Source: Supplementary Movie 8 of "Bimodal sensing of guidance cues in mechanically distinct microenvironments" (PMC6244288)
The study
The authors print narrow lines of type-I collagen, imitating aligned matrix fibres, on soft or stiff polyacrylamide gels. They film human breast carcinoma cells on them and test what substrate stiffness, contractility and actin regulators do in the cells' response to the lines.

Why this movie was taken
It is the soft-gel, Arp2/3-inhibited case in a set of films on parallel lines. MDA-MB-468 cells are in 50 µM CK666, an inhibitor of the Arp2/3 complex (which nucleates branched actin), on a gel of G' = 2.3 kPa. Red: the fluorescently tagged collagen lines, running vertically, 1 µm wide and 15 µm apart. Grey: the cells in transmitted light, with no fluorescent cell marker apparent. Single panel; the printed clock (hours:min) runs from 00:00 to 01:13 over 74 frames, about 1 min apart. There is no scale bar, but the line spacing gives the scale.

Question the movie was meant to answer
How do cells with inhibited Arp2/3 behave over time on soft collagen lines, and does their shape or edge activity relate to the lines?

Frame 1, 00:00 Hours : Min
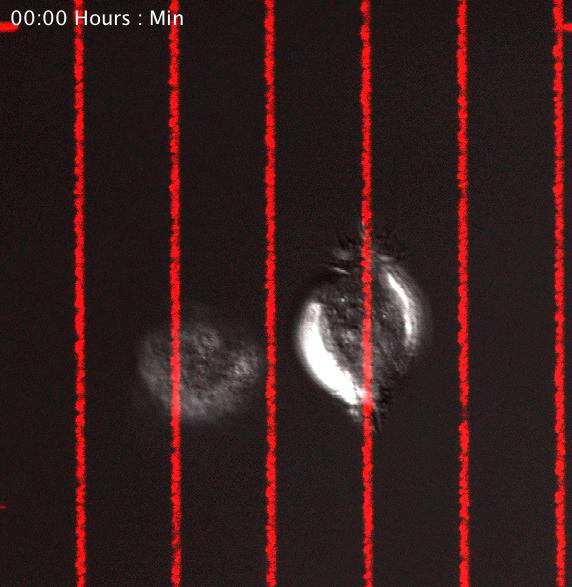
Two MDA-MB-468 carcinoma cells sit on a soft gel whose only printed adhesive is collagen lines, so their integrins should find ligand in 1 µm strips separated by 15 µm of poorly adhesive gel. In epithelial-type carcinoma cells, Arp2/3 normally builds branched actin that pushes out broad lamellipodia, which can bridge such gaps and blur the directional cue. Formins and bundling proteins build straight filaments for filopodia, while myosin II pulls on adhesions, which mature poorly on a compliant substrate. With CK666 suppressing branching, the film asks whether the remaining protrusions follow the lines and whether the cell elongates along them.

At the start, the more contrasted cell is centred on one line and still thick and rounded, about 20 µm wide, its steep flanks refracting strongly and bulging over the bare gel. Its edge structure is already polarised: fine, spiky projections cluster at the two poles where the line leaves the body, whereas the flanks are smooth and no broad lamellipodium is evident. These spikes are probably filopodia or retraction fibres; one frame cannot separate them. The neighbour lies across the next line but one, faint, blurred and without visible spikes, perhaps weakly attached or out of focus.

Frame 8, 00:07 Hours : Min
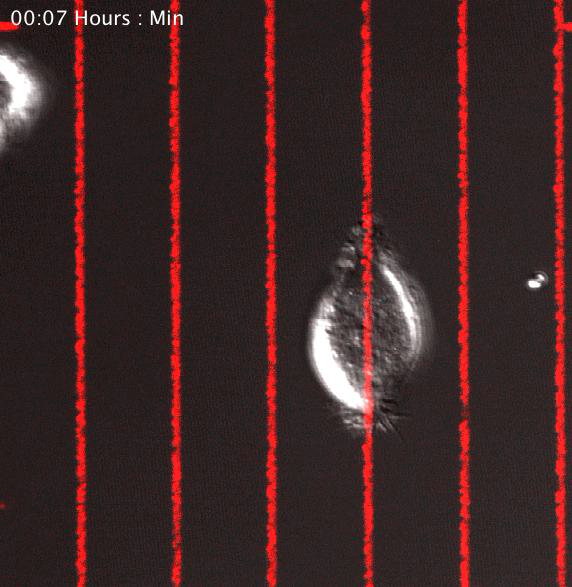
The anchored cell is beginning to polarise along its collagen line, changing from a rounded body to a teardrop. One pole draws out into a tapered cone centred on the line, while the flank over bare gel moves in by about 2 µm. End-to-end length rises only slightly, to roughly 35 µm, so this is mostly reshaping, probably adhesion at the poles combined with cortical tension over the unattached sides.

At the opposite pole the spikes multiply and fan out, some obliquely over bare gel, although the body has not withdrawn there. That favours actively extended filopodia over retraction fibres, and fits formin- or bundling-driven actin persisting under CK666. The spikes probe off the line, but no broad sheet fills between them or reaches a neighbouring line.

The faint neighbour was evidently not attached: it shifts sideways within minutes and is gone by 00:04, so it was floating and says nothing about guidance. The rounded cell now at the field's edge may be another drifter.

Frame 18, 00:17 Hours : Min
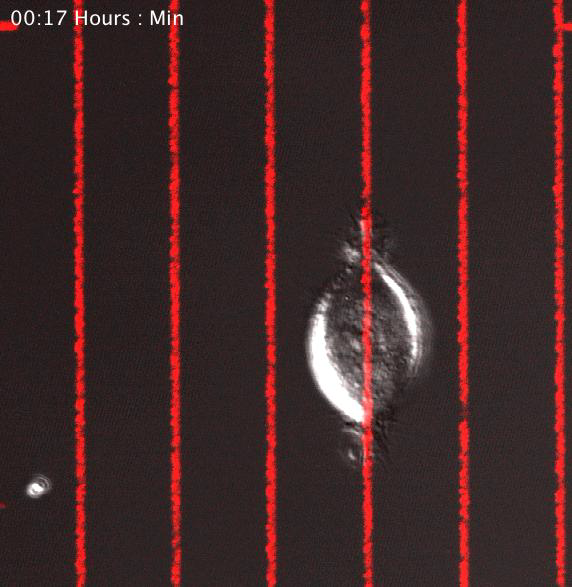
The cell is turning its teardrop into a two-ended spindle by extending along its collagen line, mostly at the formerly blunt pole. That pole's spiky fringe advances about 4–5 µm in 10 min, while the opposite tip fluctuates with little net gain, so end-to-end length reaches about 39 µm. The body stays about 19 µm wide and does not translocate, so this is polar protrusion with little spreading or migration. The earlier cone therefore did not establish a lasting front and rear.

Both poles keep remodelling from minute to minute. Short spikes still splay over bare gel, but net extension follows the line, as expected if only filopodia touching collagen gain integrin anchorage. Small rounded knobs beside the line at each pole could be blebs or pieces of folded membrane; transmitted light cannot decide. A brief bulge on one shoulder at 00:10 leaves no lasting protrusion, and the flanks still form no broad lamellipodium, consistent with suppressed Arp2/3. The rounded cell at the field's edge is gone by 00:09, consistent with drifting.

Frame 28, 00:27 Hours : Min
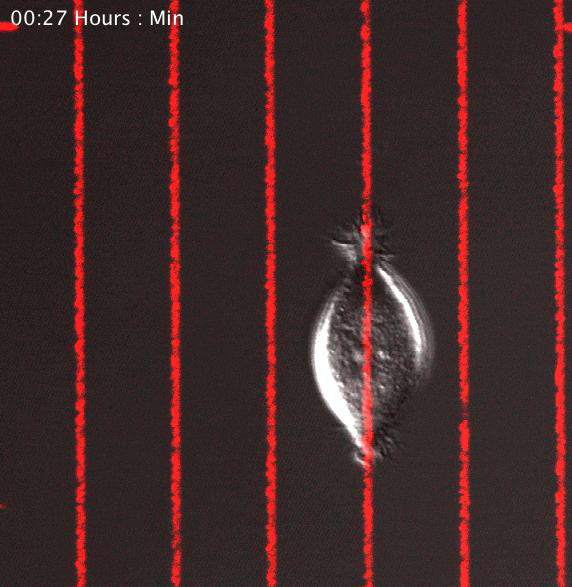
The cell is now shifting its body along the collagen line more than extending further. Its tip-to-tip length holds near 40 µm and its width near 19 µm, but the thick cytoplasm moves about 3 µm into one pole, mostly between 00:17 and 00:24, turning that rounded end into a cone. Part of this shift is taken back by 00:27. The other pole is left as a narrow neck that still ends in a spiky fringe. Probably adhesions at both tips hold the length while cortical myosin squeezes cytoplasm between them. With both tips in place, this is a shift of the body, not yet migration.

Spikes also appear on one flank over bare gel around 00:19–00:20, reach only 2–3 µm and are gone by 00:22, so protrusion is not strictly confined to the poles. Their brief life fits filopodia that find no collagen to grip. At the extending pole, a thin, round-edged sheet about 5 µm across opens beside the line at 00:18. Spikes replace it by 00:20, and a fainter, smaller one shows at 00:24. This could be a small ruffle from residual Arp2/3 activity or a flattened membrane fold. At the necked pole the knobs reshape into a little spiky fan, favouring folded membrane over blebs. No broad lamellipodium forms.

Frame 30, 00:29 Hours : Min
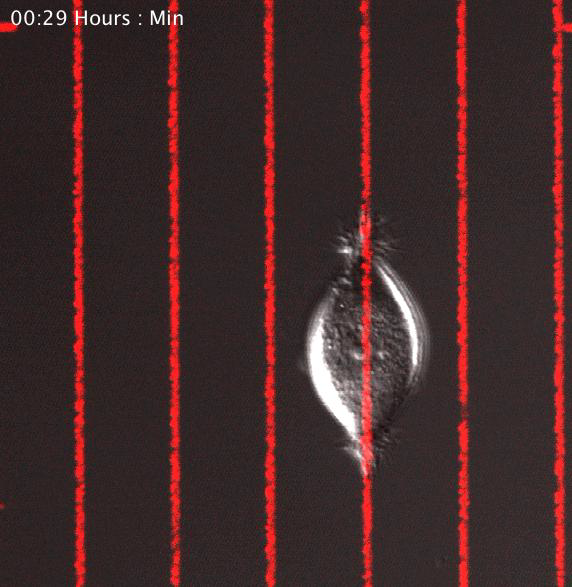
The cell is re-extending a narrow tip from its newly conical pole along the collagen, while the rest of the body holds its shape. The rounded knob there gives way to a taper that gains about 1.5 µm in 2 min, but this only brings the tip back to where it had reached at 00:25, so it is a fluctuation of the edge more than new ground. Short spikes splay on both sides of its base, yet the regained length lies on the line. Actin assembly at anchored filopodia probably drives this, perhaps helped by the cytoplasm that moved in earlier.

The necked pole makes no clear advance and is the less steady end: its fringe draws back about 2 µm at 00:28 and returns by 00:29, while its curved side fold collapses and reopens as a spiky fan. Such fast turnover fits a small membrane fold supported by unbranched actin bundles, though residual Arp2/3 activity cannot be excluded. The flanks stay about 19 µm apart and largely smooth; a faint bump on one appears only at 00:29, too briefly to count as lateral protrusion.

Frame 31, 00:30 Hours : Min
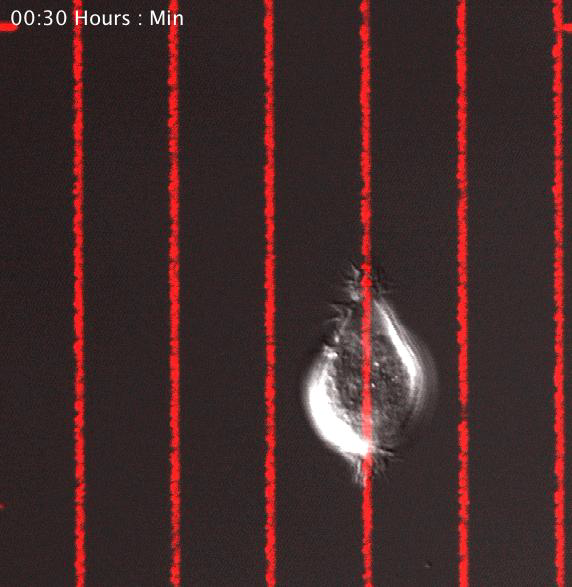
The cell has just lost its grip at the necked pole and recoiled along its collagen line, the first real translocation in the film. Within one minute that spiky tip draws in about 8 µm, while the opposite tip stays anchored and gains only about 1 µm, so tip-to-tip length falls from roughly 41 to 35 µm. The collagen pattern stays in place, so this is cell movement. Adhesions at the neck probably failed under accumulated myosin tension; the speed suits release of stored tension better than gradual disassembly, though frames a minute apart cannot separate the two.

The thick cytoplasm surges toward the anchored pole, rounding its cone into a blunt bulge and widening the body to about 21 µm. The ragged shoulder beside the retracting pole is probably slack membrane and retraction fibres rather than new protrusion. Even during recoil the cell stays centred on its line, and no broad lamellipodium appears.

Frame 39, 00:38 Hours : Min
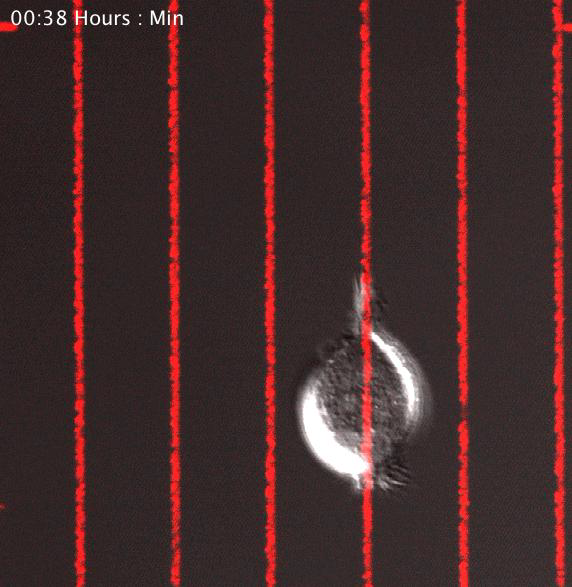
The cell is making a second, smaller slip along its collagen line, after briefly trying to re-extend. Until 00:35 the pole that had recoiled regains about 3 µm along the collagen, with a spiky fan turning over at its end, so the first failure was partial or contact was rebuilt quickly. Between 00:35 and 00:37 that fan collapses into a thin, straight tail, its tip draws back about 5 µm, and the cell body rounds up and shifts 3–4 µm toward the other pole. This looks like another release of weak adhesions under myosin tension, with the tail probably held by the few remaining contacts.

The leading pole gains only about 1 µm on the line. Its spikes fan mostly to one side, reaching some 6–7 µm from their own line, less than half way to the next, without pulling the body off the collagen. The ragged shoulder smooths within minutes, supporting slack membrane. Tip-to-tip length stays near 35 µm and width near 21 µm, so the cell shifts along the line without elongating.

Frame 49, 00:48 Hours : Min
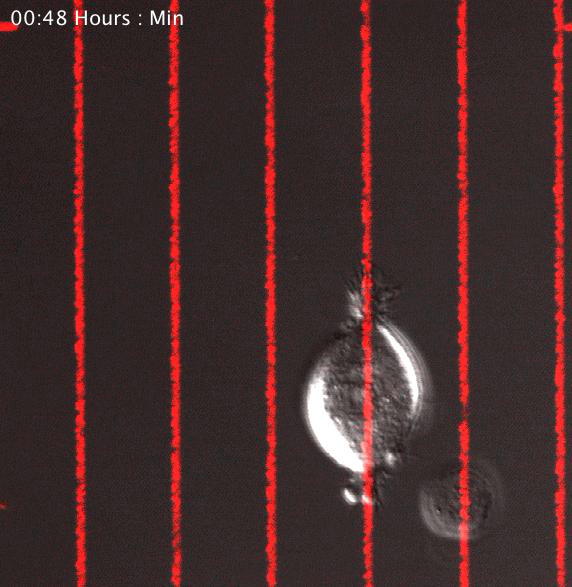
The cell lengthens again along its collagen line, almost entirely at the pole that has led so far. That tip gains about 2.5–3 µm, bringing tip-to-tip length to about 37 µm. At the pole that had slipped, the thin tail advances about 2 µm by 00:40, loses this again as it broadens into a spiky fan around 00:42–00:46, and ends with no clear net gain. It has regained a broader hold but little ground. The body narrows slightly, to about 20 µm, and moves back only about 1 µm, so the earlier slips are not reversed. One end therefore advances steadily while the other fails and rebuilds, a front-rear bias without a broad leading edge.

At the leading pole, the sideways spikes gather into oblique bundles around 00:41–00:43, fan out again, and have mostly collapsed by 00:48 without reaching the next line. Rounded knobs appear beside the collagen there from 00:45, either small blebs or membrane folded as the spikes collapse. On the flank above this pole, smooth round bulges about 3 µm across swell over bare gel at 00:39 and again at 00:42, each gone within a minute. These are probably blebs, as expected when cortical tension is high. Still no broad lamellipodium forms. The faint cell that arrives travels about 25 µm in two minutes, so it is drifting, not crawling.

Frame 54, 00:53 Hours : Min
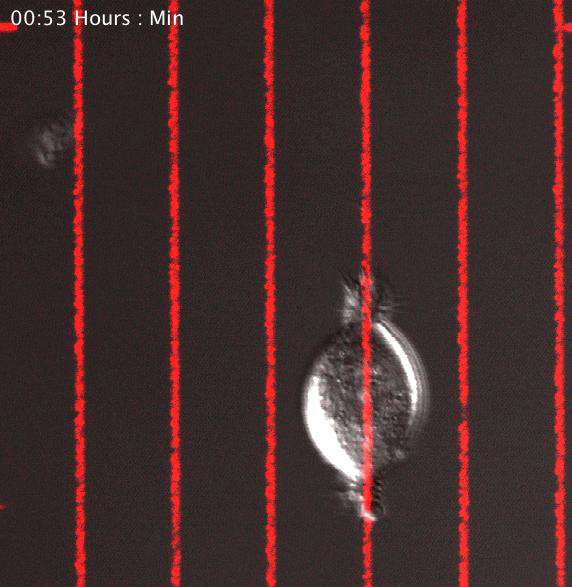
The cell keeps its grip at both poles and again remodels them along the collagen line, with only a small net gain. The pole that led during the earlier slips advances about 2 µm and its blunt end draws into a taper. The opposite tip changes by no more than about 1 µm, so tip-to-tip length reaches roughly 39 µm and the body stays about 19 µm wide.

The knobs at the tapering pole merge or shrink by 00:50, give way to a spiky fan at 00:51, become an oblique ridge at 00:52, then spikes again. This favours membrane folding and unfolding around actin bundles over blebbing. At the other pole, closely spaced parallel spikes at 00:52 could be webbed by a little membrane, but splay apart within a minute; residual Arp2/3 activity remains possible.

No broad lamellipodium forms on the flanks. Probably filopodia are renewed constantly, but only those holding collagen add length. The neighbour drifts away by 00:51.

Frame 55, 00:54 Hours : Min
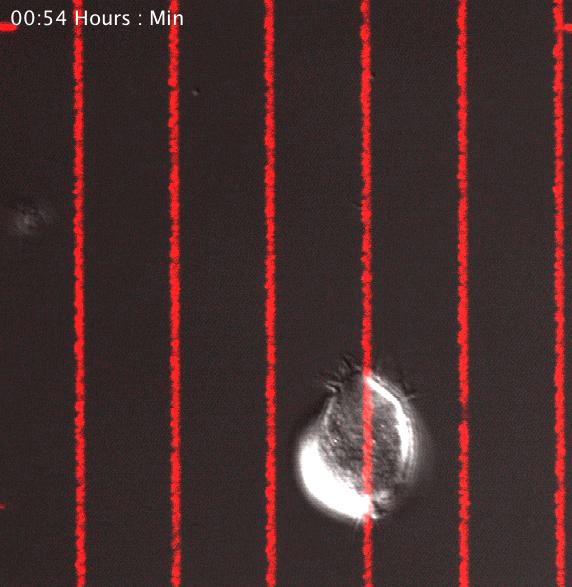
The cell has lost its hold again at the pole that slipped before, in the largest recoil so far. Within one minute that tip draws in about 14 µm along the collagen, while the opposite tip stays in place. Tip-to-tip length drops from about 39 to 25 µm, erasing the slow re-extension since 00:38, and the body jumps about 8 µm along the line. Weak adhesions on the soft gel probably gave way under myosin tension. In MCF10A epithelial cells, Arp2/3 inhibition cuts nascent adhesion assembly and leaves protrusions poorly stabilised (PMC4072770), so the drug may also weaken the anchorage here. A floating cell drifts about 12–13 µm in roughly the same direction, so fluid drag might have helped, but the cell shortens against a fixed tip, which favours release of contractile tension.

The cytoplasm surges into the anchored pole, turning its taper into a rounded bulge on one flank; width rises only slightly. Short spikes ringing the retracted end are probably retraction fibres or collapsed filopodia. No broad lamellipodium appears. Repeated failure at one end, with the other holding, points to unequal anchorage.

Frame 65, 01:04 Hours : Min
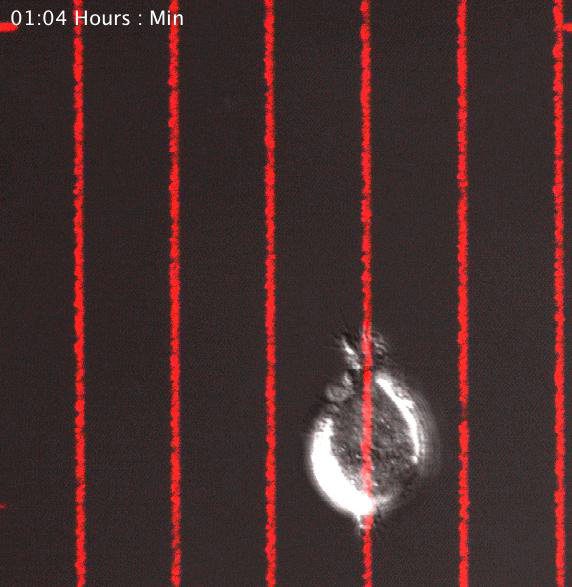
The cell is rebuilding its hold along the same collagen line, first at the pole that had just torn loose. By 00:56 a narrow cone extends there along the collagen while the thick body behind it stays rounded, so thin protrusion leads and cytoplasm has yet to follow. Unbranched actin bundles regaining integrin contact probably drive this. Net gain is about 5 µm, with spiky fans and rounded folds replacing one another from minute to minute.

The opposite pole holds without spikes, then from about 01:00 sends out a thin process along the line that adds little more than 1 µm. Tip-to-tip length recovers to about 32 µm, well short of the 39 µm before recoil. The body stays about 20 µm wide, and its bulging flank settles back by 1–2 µm.

Regrowth at the failed pole suggests a repeatedly weaker anchorage rather than a committed rear. Knobs appear on its shoulder, either folds or small blebs, but no broad lamellipodium forms.

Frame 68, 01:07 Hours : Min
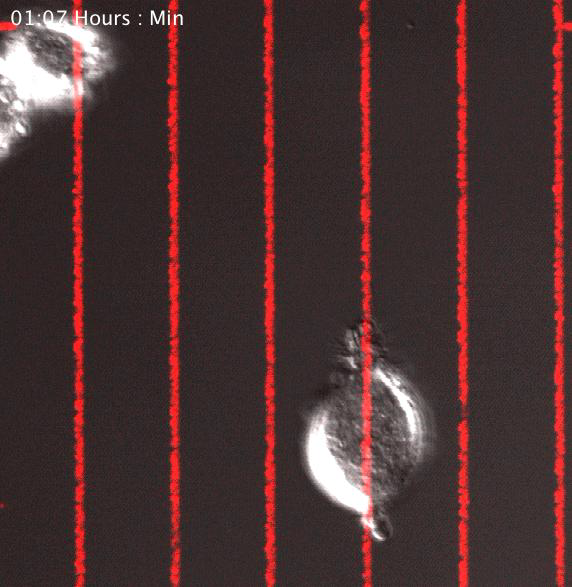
The cell keeps rebuilding its grip on the collagen line, but only the regrowing pole gains. The pole that tore loose at 00:54 adds 1–2 µm along the line, all of it by 01:06, bringing tip-to-tip length to about 33 µm. The opposite thin process holds its place without advancing. The body stays 19–20 µm wide and moves less than 1 µm toward the regrowing pole, so this is still protrusion with little migration.

At the regrowing pole, the shoulder knobs shrink and are gone by 01:06 as a spiky fan opens beside the line, suggesting stored membrane is taken up by protrusions. At the other pole, a rounded knob about 3 µm across swells beside the line at 01:07, reaching about 1.5 µm past the tip. Appearing within a minute and lying off the collagen, it is plausibly a bleb, though one frame cannot exclude folded membrane, and it should not be counted as adhesive extension. The flanks remain free of broad lamellipodia.

A cell cluster enters from 01:05 and shifts many micrometres per minute, so it is probably floating. The attached cell does not recoil meanwhile, which modestly weakens fluid drag as the cause of the earlier detachment.

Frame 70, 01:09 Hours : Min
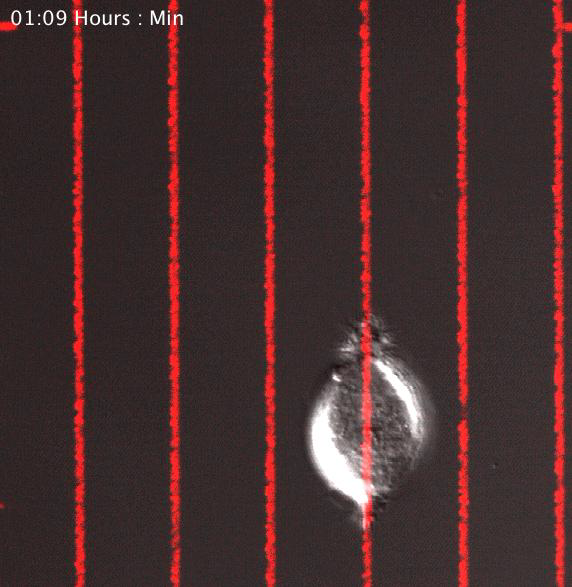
The cell is taking back a small protrusion at one pole while keeping its grip along the collagen line at both ends. At the pole that held through the 00:54 recoil, the rounded knob is gone by 01:08. A few short spikes and a narrow cone centred on the collagen remain, so that end draws in by about 2 µm, mostly by losing the knob. Bleb retraction by cortical myosin could act this fast, but a collapsing membrane fold would look the same.

At the regrowing pole, the spikes spread to both sides of the line and the tip gains no more than about 0.5 µm. The thick body follows by roughly 1 µm and tapers into that pole, so cytoplasm is probably beginning to fill behind the protrusion. Tip-to-tip length is about 33 µm and width about 19 µm, with no broad lamellipodium.

The floating cluster leaves by 01:09 without any recoil, again weakening the drag explanation.

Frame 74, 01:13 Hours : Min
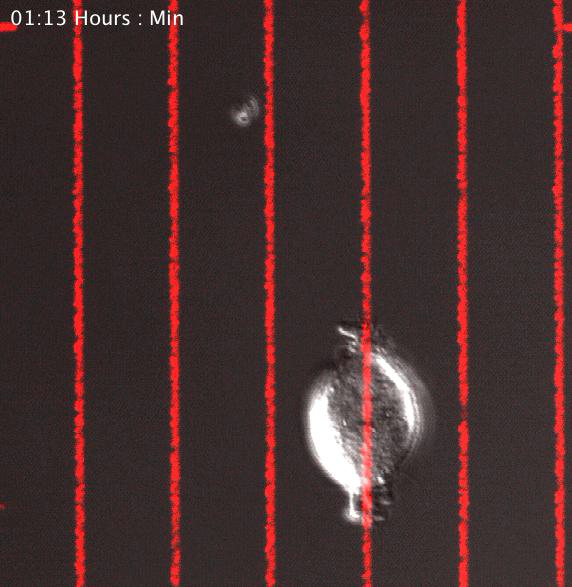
The cell is shifting its thick body along the collagen line while both ends keep hold, so cytoplasm moves but the footprint does not grow. The body moves only about 1 µm further toward the regrowing pole. At the opposite pole the cone empties and by 01:11 breaks up into oblique ridges, then a thin stalk with a knob beside the line and short spikes across it. The tip there stays in place, so contacts probably still grip as cortical myosin moves cytoplasm away. A similar neck preceded the 00:30 recoil, but none follows before the film ends. The knob on a stalk fits folded or trailing membrane better than a bleb on the cortex. A smooth bulge that swells on the opposite shoulder over bare gel at 01:10, and is gone a minute later, is more convincing as a bleb.

The regrowing pole replaces its ridges and spikes each minute and draws back about 1 µm. Length is about 32 µm and width about 19 µm, near the early values. Over 73 min, this cell's actin-rich spikes stay concentrated where the line meets its poles, with brief flank spikes and bulges as exceptions and no broad lamellipodium, yet repeated detachment prevents lasting elongation. One cell without an untreated comparison cannot assign this to Arp2/3 inhibition.

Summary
One MDA-MB-468 cell attaches along a single collagen line and extends spiky protrusions, probably filopodia of unbranched actin, mainly at its two poles. Only those gripping collagen seem to add lasting length, while cortical tension probably keeps the thick body rounded over bare gel. Between 00:00 and 00:27 the cell lengthens from about 32 to 40 µm and becomes a spindle about 19 µm wide. One pole then fails repeatedly: it recoils about 8 µm at 00:30, slips about 5 µm at 00:35–00:37, and recoils about 14 µm at 00:54, leaving the cell near 25 µm long. Weak adhesions yielding to myosin tension are a likely cause. After each failure the same pole re-extends along the line, though with little net gain after the second, while the other holds or advances, creeping forward at roughly 0.3 µm per minute until 00:54. Small round bulges, probably blebs, come and go on the flanks. The cell ends at 01:13 about 32 µm long, with its body moved about 14 µm along the line. The other cells were floating.

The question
The movie answers this partly. For this cell, shape and edge activity clearly relate to the line: spikes concentrate at the poles (00:00, 00:27, 00:48, 01:13), lasting extension follows the collagen, the body stays centred on it, and no broad lamellipodium or bridge to another line appears. Elongation is modest and unstable, peaking near 40 µm and undone by the recoils at 00:30 and 00:54. Probing is not strictly confined: spikes splay over bare gel, and a small sheet opens briefly at 00:18.

The movie alone cannot separate drug from gel. In companion films of the study, a CK666 cell on stiff lines stays about 58–65 µm long for two hours with no abrupt recoil. An untreated cell on soft lines lengthens to about 80 µm over four hours before one end tears free near 04:22. This suggests that soft gel plus Arp2/3 inhibition makes failure frequent, but an untreated cell on stiff lines also rounds up late in its film, and each comparison is only one or a few cells. In related carcinoma cells on dense collagen lines, Arp2/3 inhibition likewise gives elongated cells with microspiked ends bearing small adhesions (PMC6226003).

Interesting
1. The cell translocates by slipping: the same pole fails three times while the opposite end advances about 15 µm overall. This could be a ratchet driven by unequal adhesion, without a lamellipodium. Arp2/3 inhibition sharply reduces nascent adhesion assembly in other cells (PMC4072770), so weak anchorage may matter as much as high tension. I am confident about the movement and moderately confident about the mechanism. Paxillin imaging with traction force microscopy, with and without blebbistatin and under controlled flow, would test it.

2. Knobs and ridges at the poles turn into spiky fans within minutes and reappear, as at 00:48–00:53. They may store membrane released by recoil and reused in protrusion. The smooth flank bulges at 00:39, 00:42 and 01:10 look more like blebs, which become commoner in MCF10A cells when Arp2/3 is inhibited (PMC4072770). Confidence is low. A membrane dye with F-actin and myosin II reporters would separate folds from blebs.

3. The cell never reaches a second line. Spikes at the poles extend 6–7 µm sideways from their own line, leaving about 8 µm to the next, and the flank spikes extend only 2–3 µm across a gap of 5–6 µm. In a companion film, a blebbistatin-treated cell with Arp2/3 uninhibited on the same soft lines captures the neighbouring line at about 00:40, so the gap can be crossed. Short reach without branched actin, under high tension, is therefore a likely limit. Confidence is moderate. Combining CK666 with blebbistatin, and CK666 washout, would separate the two.

